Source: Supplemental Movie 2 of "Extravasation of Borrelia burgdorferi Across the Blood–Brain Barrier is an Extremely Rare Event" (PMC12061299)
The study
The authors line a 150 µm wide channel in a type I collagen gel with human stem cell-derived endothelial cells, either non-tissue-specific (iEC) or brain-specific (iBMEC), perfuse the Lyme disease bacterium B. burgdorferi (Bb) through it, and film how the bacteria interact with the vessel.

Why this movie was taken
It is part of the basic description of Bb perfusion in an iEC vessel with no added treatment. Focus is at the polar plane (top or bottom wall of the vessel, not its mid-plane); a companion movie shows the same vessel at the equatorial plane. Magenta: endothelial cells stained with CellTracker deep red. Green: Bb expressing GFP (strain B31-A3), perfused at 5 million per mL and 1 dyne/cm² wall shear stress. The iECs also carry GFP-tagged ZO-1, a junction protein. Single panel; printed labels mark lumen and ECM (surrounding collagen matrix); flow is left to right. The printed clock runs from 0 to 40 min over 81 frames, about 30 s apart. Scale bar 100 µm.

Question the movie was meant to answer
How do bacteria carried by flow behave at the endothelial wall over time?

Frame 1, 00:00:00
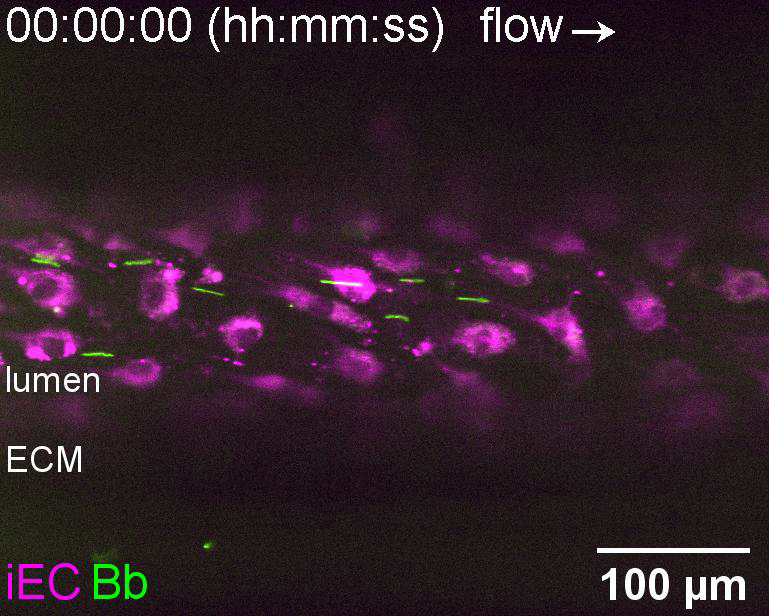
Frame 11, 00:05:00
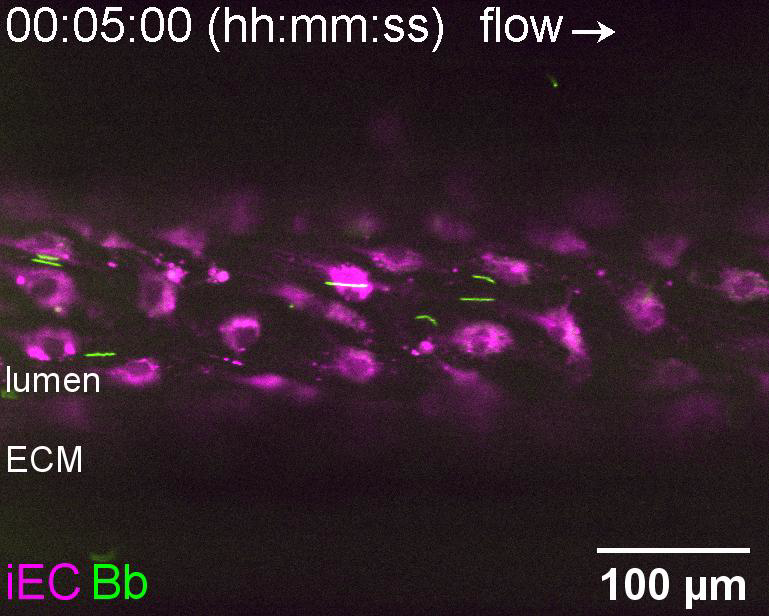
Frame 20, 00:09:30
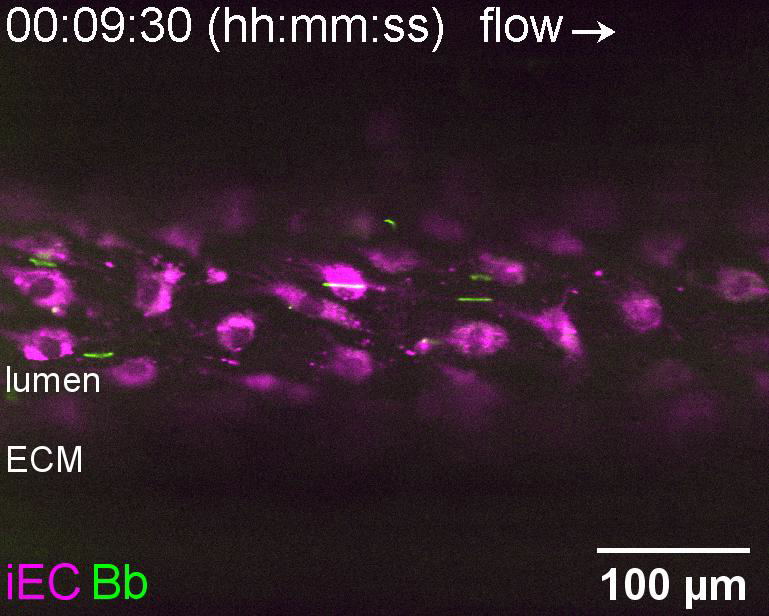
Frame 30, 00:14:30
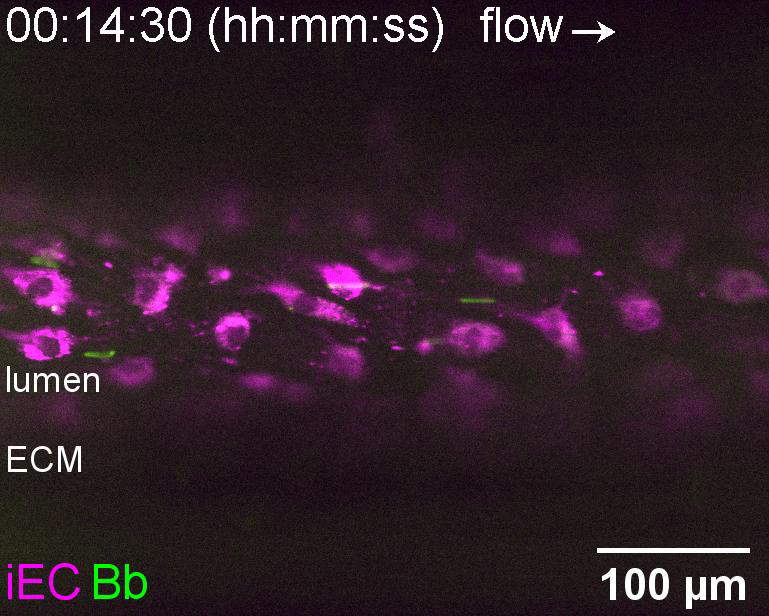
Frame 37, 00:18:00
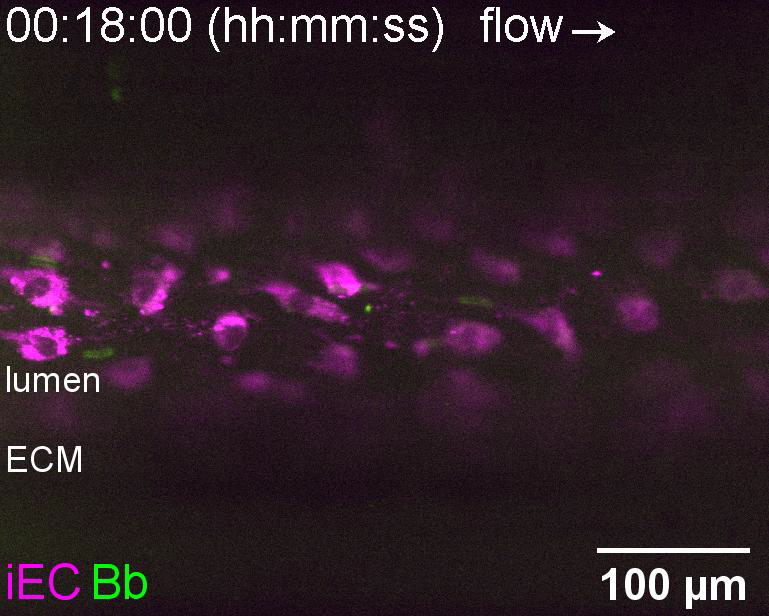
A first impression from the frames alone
Endothelial cells crawl upstream past bacteria that stay anchored. Seen: most cell bodies, including the bright cell, the rounded cell and the lower upstream cell, shift upstream by roughly 6-17 µm over 40 min. The two long-held spirochetes and some CellTracker-positive bodies stay or move slightly downstream, so stage drift cannot explain it. Known: endothelial cells can migrate against flow. Inference: these bacteria are not held by the moving cell bodies. They may be bound to exposed or deposited matrix, to stationary thin cell margins, or may lie under the cells. If so, the durable anchor in this vessel may be matrix rather than endothelial surface.

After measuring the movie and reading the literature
Vessel cells crawl upstream while Lyme bacteria stay
In one engineered vessel, all 17 tracked lining cells crept upstream while four attached Lyme bacteria stayed nearly still, but what held the bacteria in place was not tested.

What decides the interpretation cannot be run here: no z-stack, no matrix, membrane or fibronectin label. The following is a movement result, with its cause untested.

The endothelium in this vessel is not a fixed floor. All 17 of 17 cell bodies tracked crept upstream in 40 minutes, by 4.4 to 24.4 µm. Four of four well-tracked wall-bound bacteria did not go with them: before the focus reset they moved -1.2 to +1.6 µm while the nearest cells moved 4.3 to 8.0 µm upstream. Counting later segments, 6 of 7 separate by more than 3 µm; the upstream bacterium in frames 47-66 does not. Neighbouring objects move differently, so drift alone fails, although the CellTracker puncta are mixed, four of seven moving 4 µm or more upstream, and no true matrix landmark exists. Identity across the blurred frames is probable.

The creep repeats in Movie 1, 19 of 20 wall windows, about 16-17 µm per hour, but that is the same vessel. The one brain-type vessel shows only 3-4 µm, possibly drift. Decoupling was not tested in any other movie. Published work fits the cell part: microvascular endothelium can migrate against flow, and iPSC brain endothelium moves little.

The first reader's negative inference, that these bacteria are not rigidly held by the moving bodies, is supported for four bacteria. The further step to matrix is not. I lean, at about 50%, to luminal bacteria that slip or re-bind as cells slide beneath. One lay across a moving cell and was absent from frame 38; in the companion movie one bacterium is seen side-on on a cell's luminal face, and 6 of 10 wall tracks sit luminally. Against this, my focus test was indecisive: 1 of 5 bacteria weakly luminal, 1 level, 1 contrary with a saturated cell, 2 confounded by curvature. Static margins or junctions stay a serious rival, since stationary adhesion in mice is chiefly junctional. Matrix anchoring stays possible, about 18%.

Figure 1e of the source marks two of these bacteria as adhered; I found no mention of endothelial movement in the passages read, and Figures 2-7 and the supplementary figures were not viewed. Six literature searches found no report of adherent spirochetes keeping place over migrating endothelium; the nearest opened paper is PMC2542414. What is left as new is the combination, in one vessel. Its modest practical point is that a bacterium overlying a cell at one moment may not be bonded to it.

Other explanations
A. Static thin margins or junctions between bodies (about 25%). For: CellTracker shows thick bodies, downstream and upstream bacteria lie between them, and stationary adhesion in mice is chiefly junctional (PMC2542414). Against: one bacterium lay over a body; margins of a moving monolayer should also move on average. Not tested: ZO-1 is not resolvable here.
B. Exposed or deposited matrix, or lying under cells (about 18%). For: near-zero motion in frames 1-36 of 4 of 4; the supplement shows adhesion to fibronectin-coated glass; the bright-cell focus reading does not place that bacterium above its cell. Against: later downstream slip of 4-5 µm in 2 bacteria and luminal positions in Movie 1 for other, shorter-lived bacteria.
C. Luminal strands such as von Willebrand factor or plasma fibronectin (about 4%); only an abstract lead (PMC4522708).
D. Stage drift, gel shear or focus shift as the whole effect (about 3%). Against: nearby objects move differently, cell shifts differ more than fivefold, and separation is present before the frame-47 jump.

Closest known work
Nearest, opened: PMC2542414, intravital Borrelia tethering, dragging and stationary adhesion, the last chiefly at junctions; fibronectin and BBK32 drive initiation, and further molecules are likely needed for stationary adhesion. Same: adherent and creeping bacteria. Differs: no endothelial migration reported in the passages read, and shorter times.
PMC13731646 (opened): microvascular endothelium migrates collectively against flow under shear gradients; no bacteria.
PMC5543552 (opened): iPSC brain endothelium shows small displacement, HUVEC large; no bacteria.
Abstract or opening only: PMC3798183, PMC4522708; PMC4686178, PMC9166660, PMC10434219.
Left as new: only the combination, 4 bacteria in one vessel keeping place while neighbouring cells move upstream.

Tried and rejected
Whole-field registration as drift measure: the field is itself moving cells. First cell sharpness measure: noise window included printed text, nearly all values fell to zero; redone. Segmentation of the bright-cell bacterium after frame 36 follows the cell. Centroid series for downstream and upstream bacteria fail in single blurred frames or switch to the second bacterium after about frame 66, so the segment tracks are used. Tracks of x405 and x390 had NCC near zero; two others lasted only 5 frames. Focus peaks for c570, c137 and c275 extrapolate. Movie 1 tracks at x495, x172 and x541 are probably cell leakage; not relied on. The focus test as proof of apical position: downgraded after rechecking curvature and saturation.

